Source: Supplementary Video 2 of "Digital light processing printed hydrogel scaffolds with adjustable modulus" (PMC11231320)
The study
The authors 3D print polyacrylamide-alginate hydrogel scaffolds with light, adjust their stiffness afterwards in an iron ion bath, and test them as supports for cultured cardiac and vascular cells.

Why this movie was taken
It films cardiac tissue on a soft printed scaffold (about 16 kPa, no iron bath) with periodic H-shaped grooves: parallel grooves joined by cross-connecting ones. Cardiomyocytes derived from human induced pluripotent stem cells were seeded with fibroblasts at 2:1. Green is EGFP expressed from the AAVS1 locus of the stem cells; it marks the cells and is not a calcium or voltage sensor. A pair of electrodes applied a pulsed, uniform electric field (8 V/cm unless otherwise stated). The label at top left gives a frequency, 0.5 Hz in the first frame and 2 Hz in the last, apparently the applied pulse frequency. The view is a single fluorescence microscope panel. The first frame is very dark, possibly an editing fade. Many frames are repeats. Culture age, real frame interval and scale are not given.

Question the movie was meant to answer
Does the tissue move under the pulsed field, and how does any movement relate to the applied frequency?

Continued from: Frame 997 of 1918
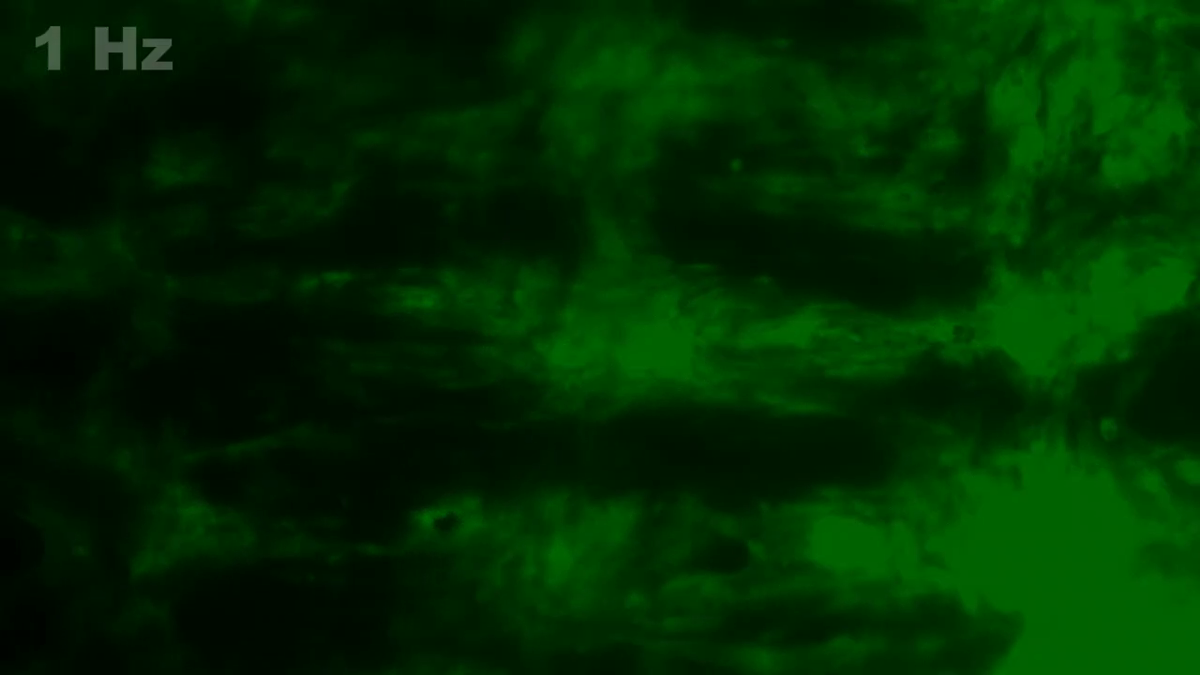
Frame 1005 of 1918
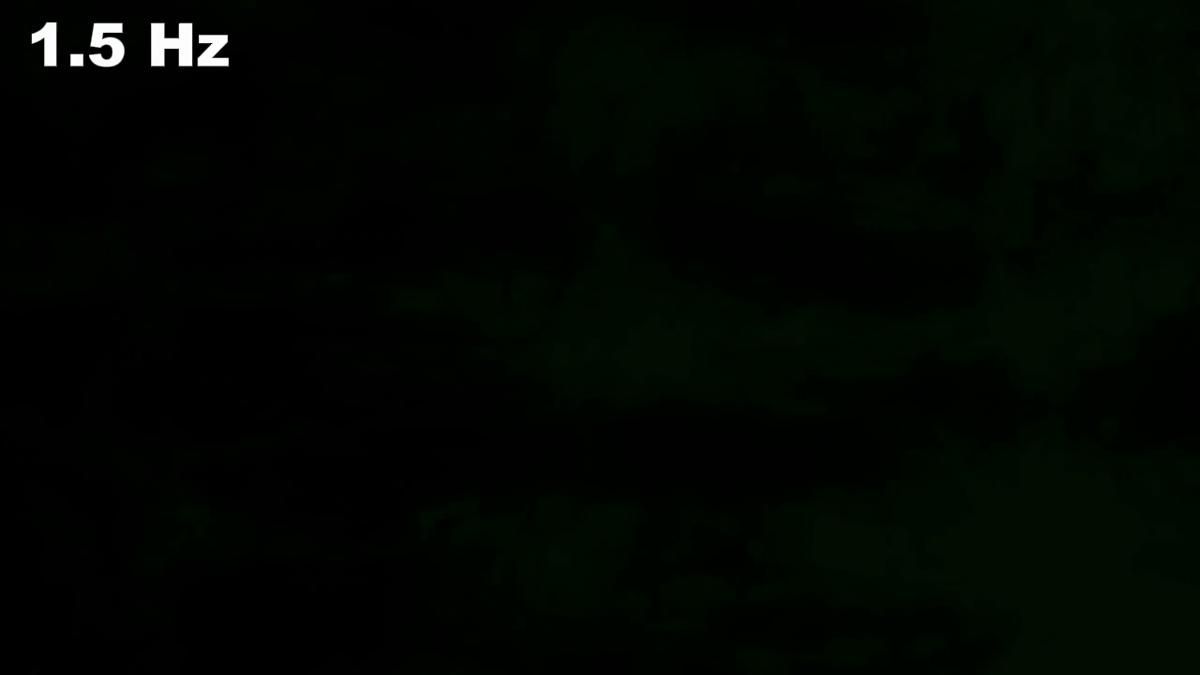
The muscle sheet is still contracted in the last legible moment of the 1 Hz fade, and then enters a 1.5 Hz segment, which leaves its cardiomyocytes about 0.67 s per cycle if the label gives the pulse rate. The two dense masses and the strands running into them reappear in the same layout. The first 1.5 Hz frame is too dark to resolve a twitch, and the darkness is again the edit and not loss of EGFP.

The new rate is a harder test of recovery. In cardiomyocytes generally, faster pacing shortens the action potential, so sodium channels recover sooner, and speeds calcium reuptake. Stem-cell-derived tissues often adapt less well: in engineered tissues with fibroblasts, twitch force falls as the rate rises (PMC7381987). Beats could therefore become smaller, skip or start before full relaxation. The cut hides the first beats after the change, when adaptation would be under way.

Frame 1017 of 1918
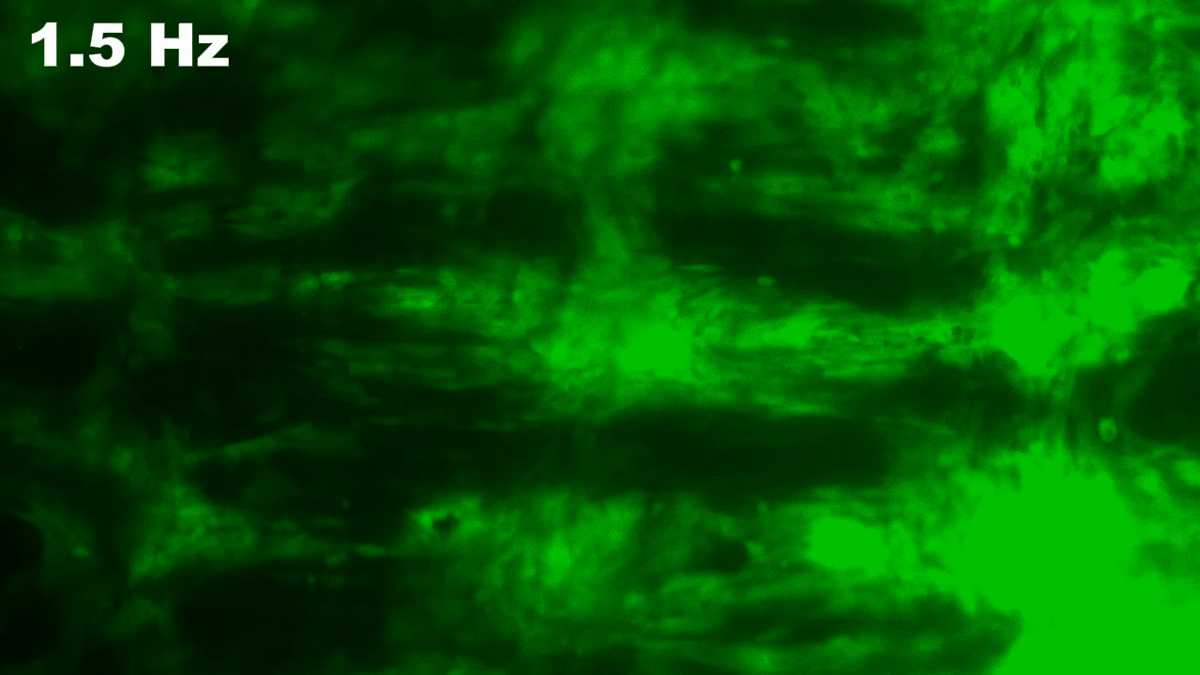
The muscle sheet begins a beat as it comes into view at 1.5 Hz. Once the fade-in makes the strands legible they lie at rest, and within a few frames the dense centre of the middle strand moves along its groove and the tissue around the lower mass draws inward, close to peak at the end of the interval. The pattern is that seen at the slower rates, so the same cells are shortening against the same anchorage. The saturated masses brighten with everything else, so the rise in brightness is not a cell response.

The strands and bridges keep their layout, allowing for a slight shift of the whole view, and the brief rest before the beat argues against myosin staying strongly engaged in diastole.

A single upstroke does not give the rate. If capture holds, the next beat should follow about 20 frames later.

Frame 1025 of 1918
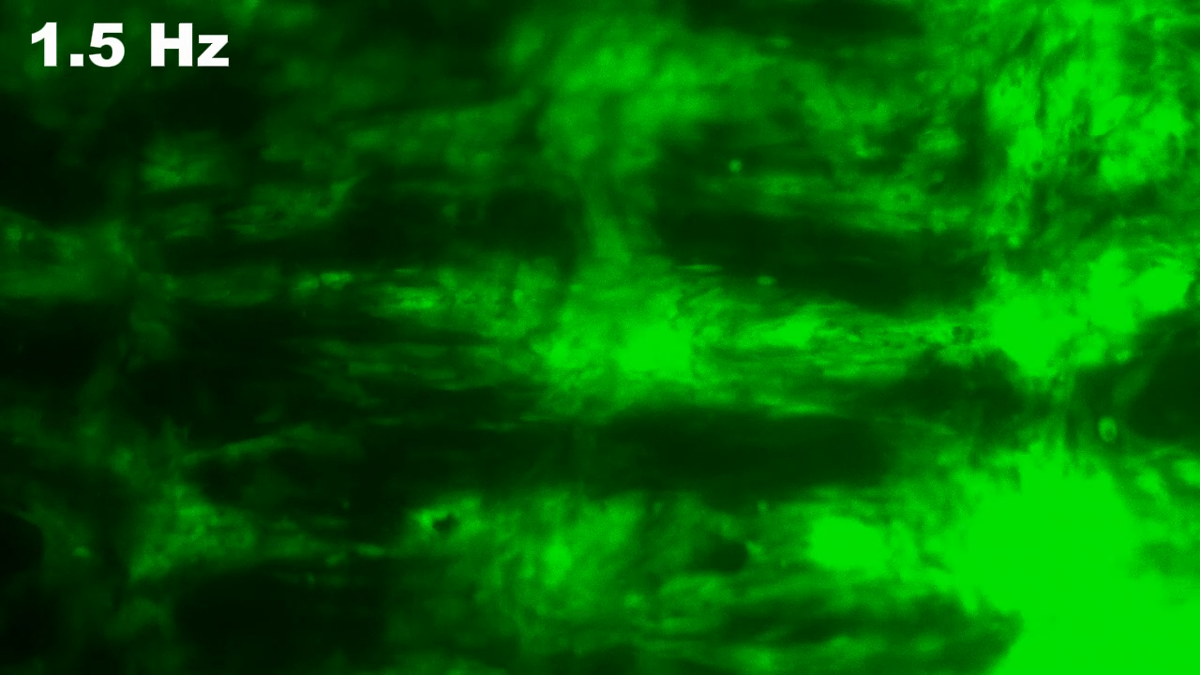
The muscle sheet relaxes from its beat as the fade-in finishes at 1.5 Hz. The strand centre and the paired dark holes slide back to their resting places in about eight frames, roughly a quarter of a second if playback is 30 frames per second. The cells thus remove calcium and release their cross-bridges well inside the 0.67 s cycle, leaving some diastole before the next pulse.

The return looks as complete as at the slower rates, so beats are not visibly fusing. Even the saturated masses brighten with the edit, which says nothing about EGFP. One beat and its relaxation show that the tissue contracts at this label, but not yet that it follows every pulse.

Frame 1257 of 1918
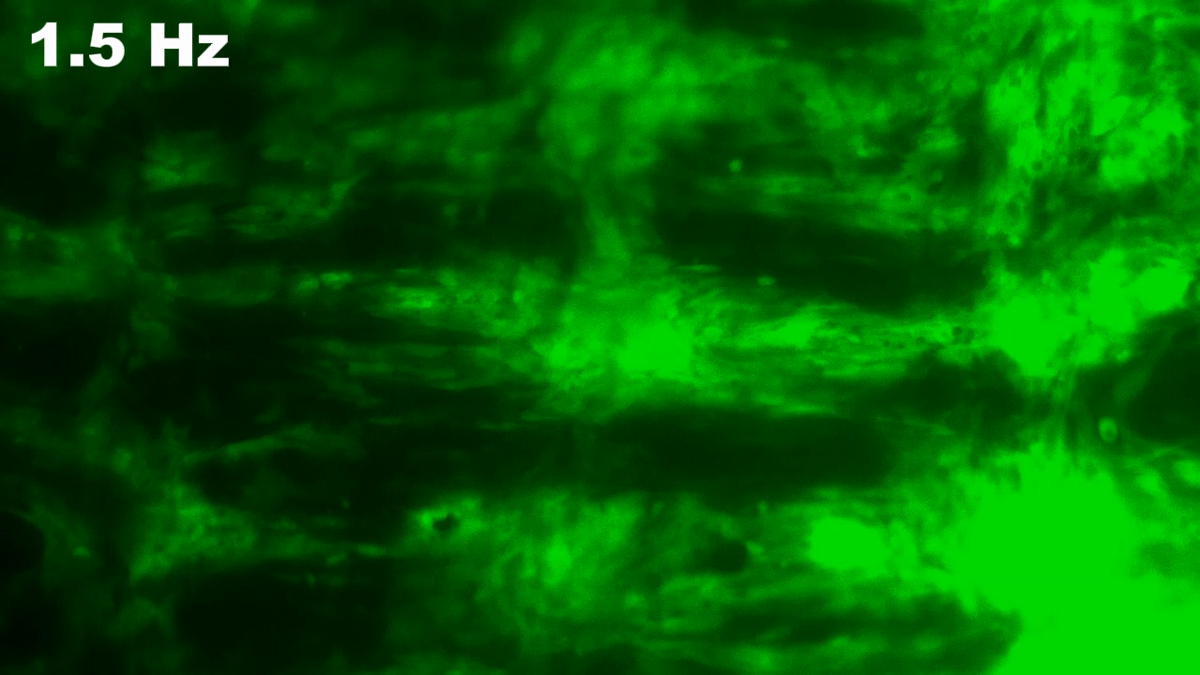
The muscle sheet follows 1.5 Hz: it beats about every 20 frames, twelve times in this interval, with the last beat at its peak as the interval closes. The rhythm has now changed with the label twice, so one beat per pulse is the natural reading at 30 frames per second, and independent spontaneous beating is hard to sustain.

The beats are smaller than before. The network's combined displacement is roughly a quarter below that at 1 Hz, although the pattern is unchanged. Stem-cell-derived tissues in other work also lose force as pacing quickens (PMC7381987), usually explained by too little time to reload releasable calcium; here that is a guess, because EGFP does not report calcium and displacement is not force.

The twitch is slightly briefer, about 0.3 s at half height, and the strands still rest for about a third of each cycle. Relaxation therefore keeps pace even while the amount of shortening falls. The slight dimming reaches the saturated masses, so it is not a cell response.

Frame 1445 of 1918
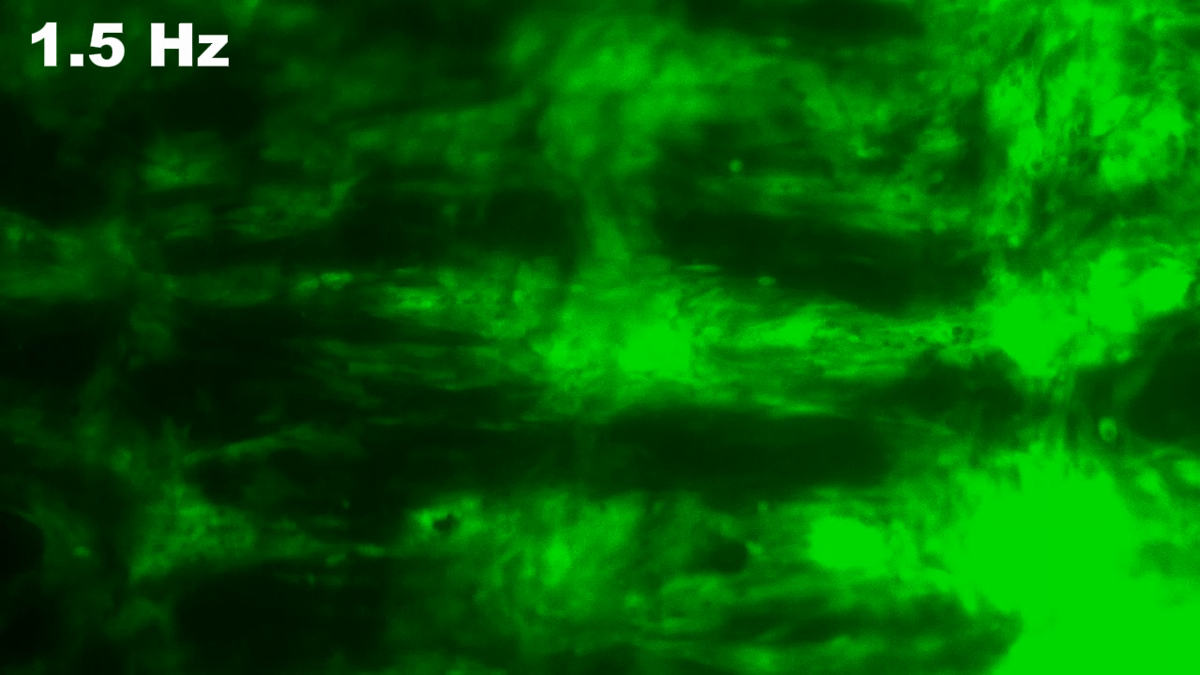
The muscle sheet keeps following 1.5 Hz, with nine more beats about 20 frames apart and no skipped cycle. Sustained one-to-one capture means that sodium channels recover within 0.67 s in enough cells to excite the whole network again each time.

The beats stay smaller than at 0.5 and 1 Hz but do not alternate visibly between strong and weak, so there is no clear mechanical alternans, a common sign in heart muscle that calcium cycling is near its limit. Sampling of only about five moments per beat could hide a mild one.

The strands return to a stable resting position between beats and develop no lasting shortening. The brief brightening partway also lifts the saturated masses and is out of step with the beats, so it is not a cell response.

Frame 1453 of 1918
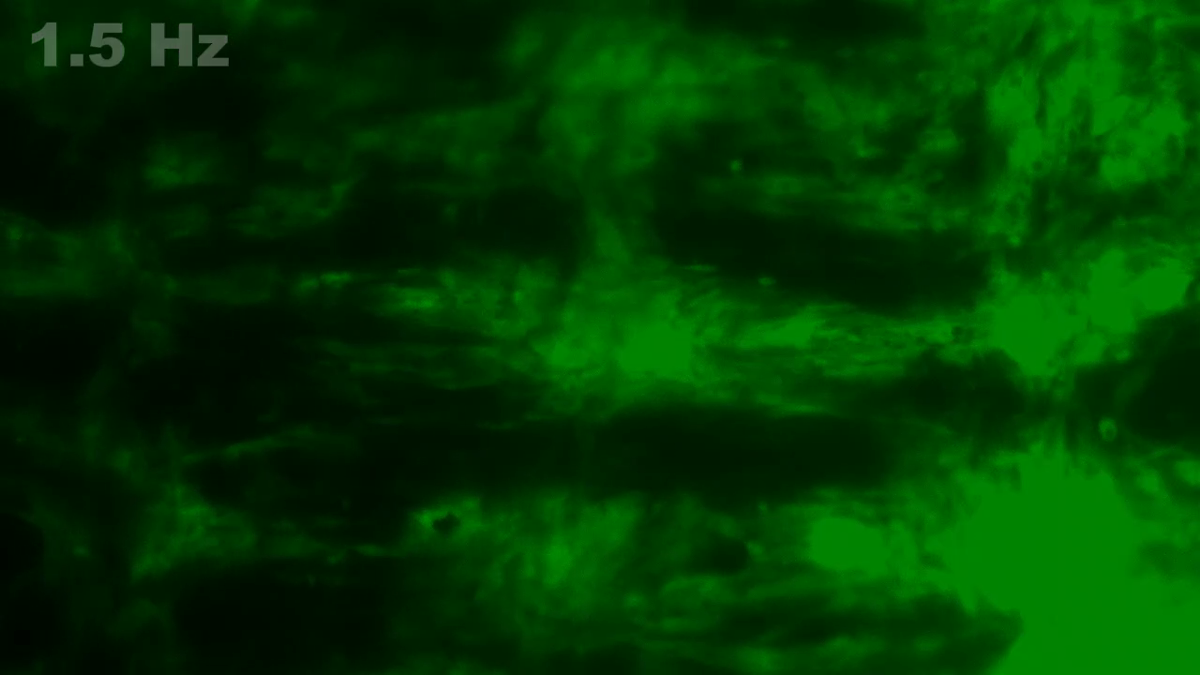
The muscle sheet starts one more beat as the 1.5 Hz segment fades out: the strands are at rest at the start of the interval, and the middle strand's centre is moving into its contracted position by the end, about 20 frames after the previous beat. The label dims with the tissue, so the darkening is an edit and not a loss of EGFP.

The cells have followed this rate to the end of the segment, with smaller beats than at the slower rates but without visible lasting shortening. Rate has therefore so far cost the tissue shortening amplitude and not capture. Less calcium released per beat is the likeliest reason, though a change in load or sarcomere response would look the same.

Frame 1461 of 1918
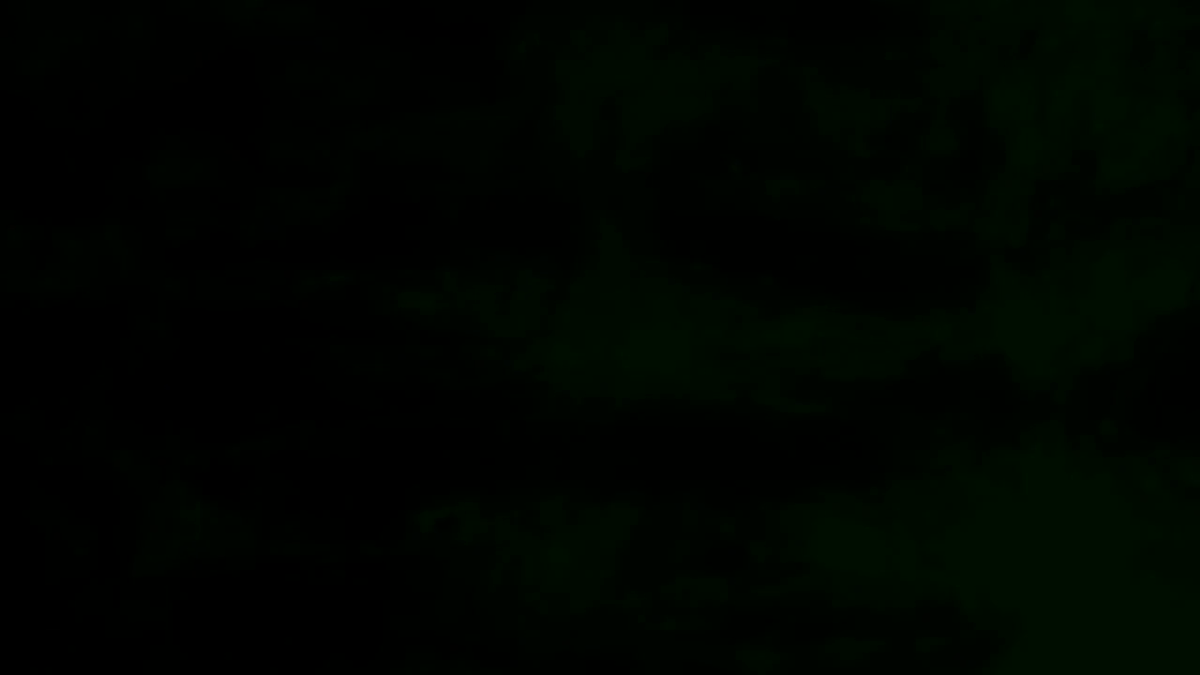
The muscle sheet is still contracted while the 1.5 Hz segment fades to black, and its relaxation is lost in the dark. In the final frame only the coarse pattern of strands and masses survives, too little to see a twitch. The rate label vanishes along with the tissue, so this is the edit again and not loss of EGFP or of cells.

No new rate is readable yet, but 2 Hz probably follows, since the movie ends there. That would leave the cells 0.5 s per cycle. In stem-cell-derived cardiomyocytes the action potential and calcium decay can each take a few tenths of a second, and here each twitch already fills about two thirds of the 0.67 s cycle. Beats could begin to crowd one another, with incomplete relaxation, still smaller twitches or skipped pulses. The break could hide any such adjustment.

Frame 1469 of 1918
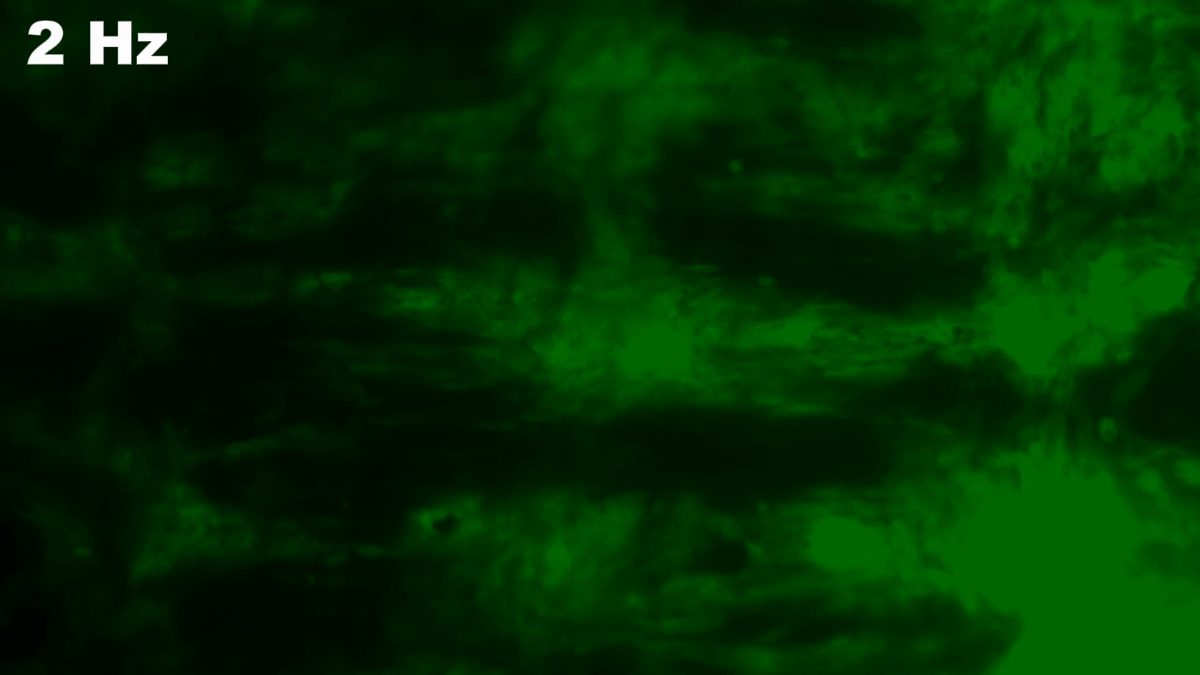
The muscle sheet now enters the 2 Hz segment guessed earlier and is at or near rest once it is legible. The very dim frames before that could hold the tail of a beat. The round cell, the streaks between the dense masses and the edges of those masses return to essentially the same places, so the cells carry no visible lasting shortening over from 1.5 Hz. The label is already bright while the tissue is dim, but the saturated masses rise with everything else, so this is still the fade and not a gain in EGFP.

If the label gives the pulse rate, each cycle lasts 0.5 s. A pulse that arrives while many sodium channels are still inactivated fails to excite, so slowly repolarising cardiomyocytes could answer only every second pulse and beat at 1 Hz. Having followed every pulse up to 1.5 Hz, the tissue should show beats either 15 or 30 frames apart at 30 frames per second; these few frames are too short to tell which.

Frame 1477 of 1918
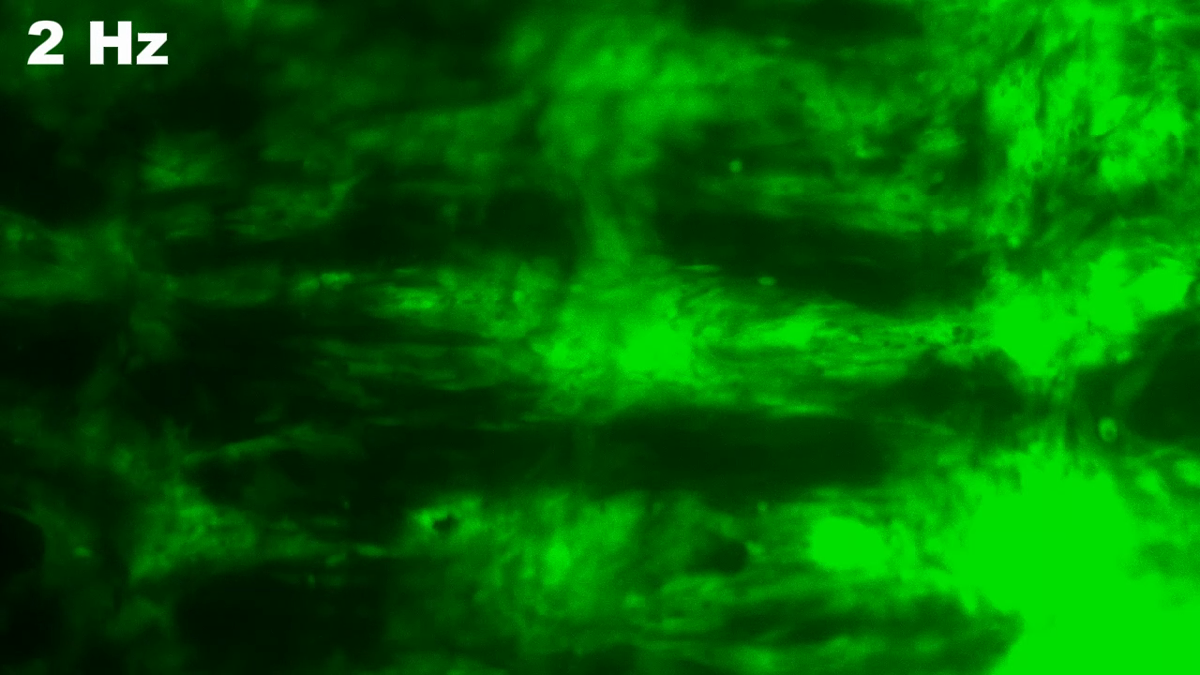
The muscle sheet stays at rest as the fade-in nears completion at 2 Hz. The round cell, the paired dark holes beside the upper dense mass and the EGFP-marked streaks between the masses keep their places, and the saturated masses brighten with everything else, confirming the edit.

The strands keep essentially the layout they had at the slower rates. If they were following every pulse, calcium left over from one beat could keep some myosin engaged into the next and hold the tissue slightly shortened; nothing here suggests that.

If playback is 30 frames per second, these frames span about half of a 0.5 s cycle, while each twitch at 1.5 Hz took most of that time from start to finish. A full quarter-second of rest leaves little room for a beat on every pulse, so a skipped pulse is now the more likely reading, but one rest does not establish a pattern.

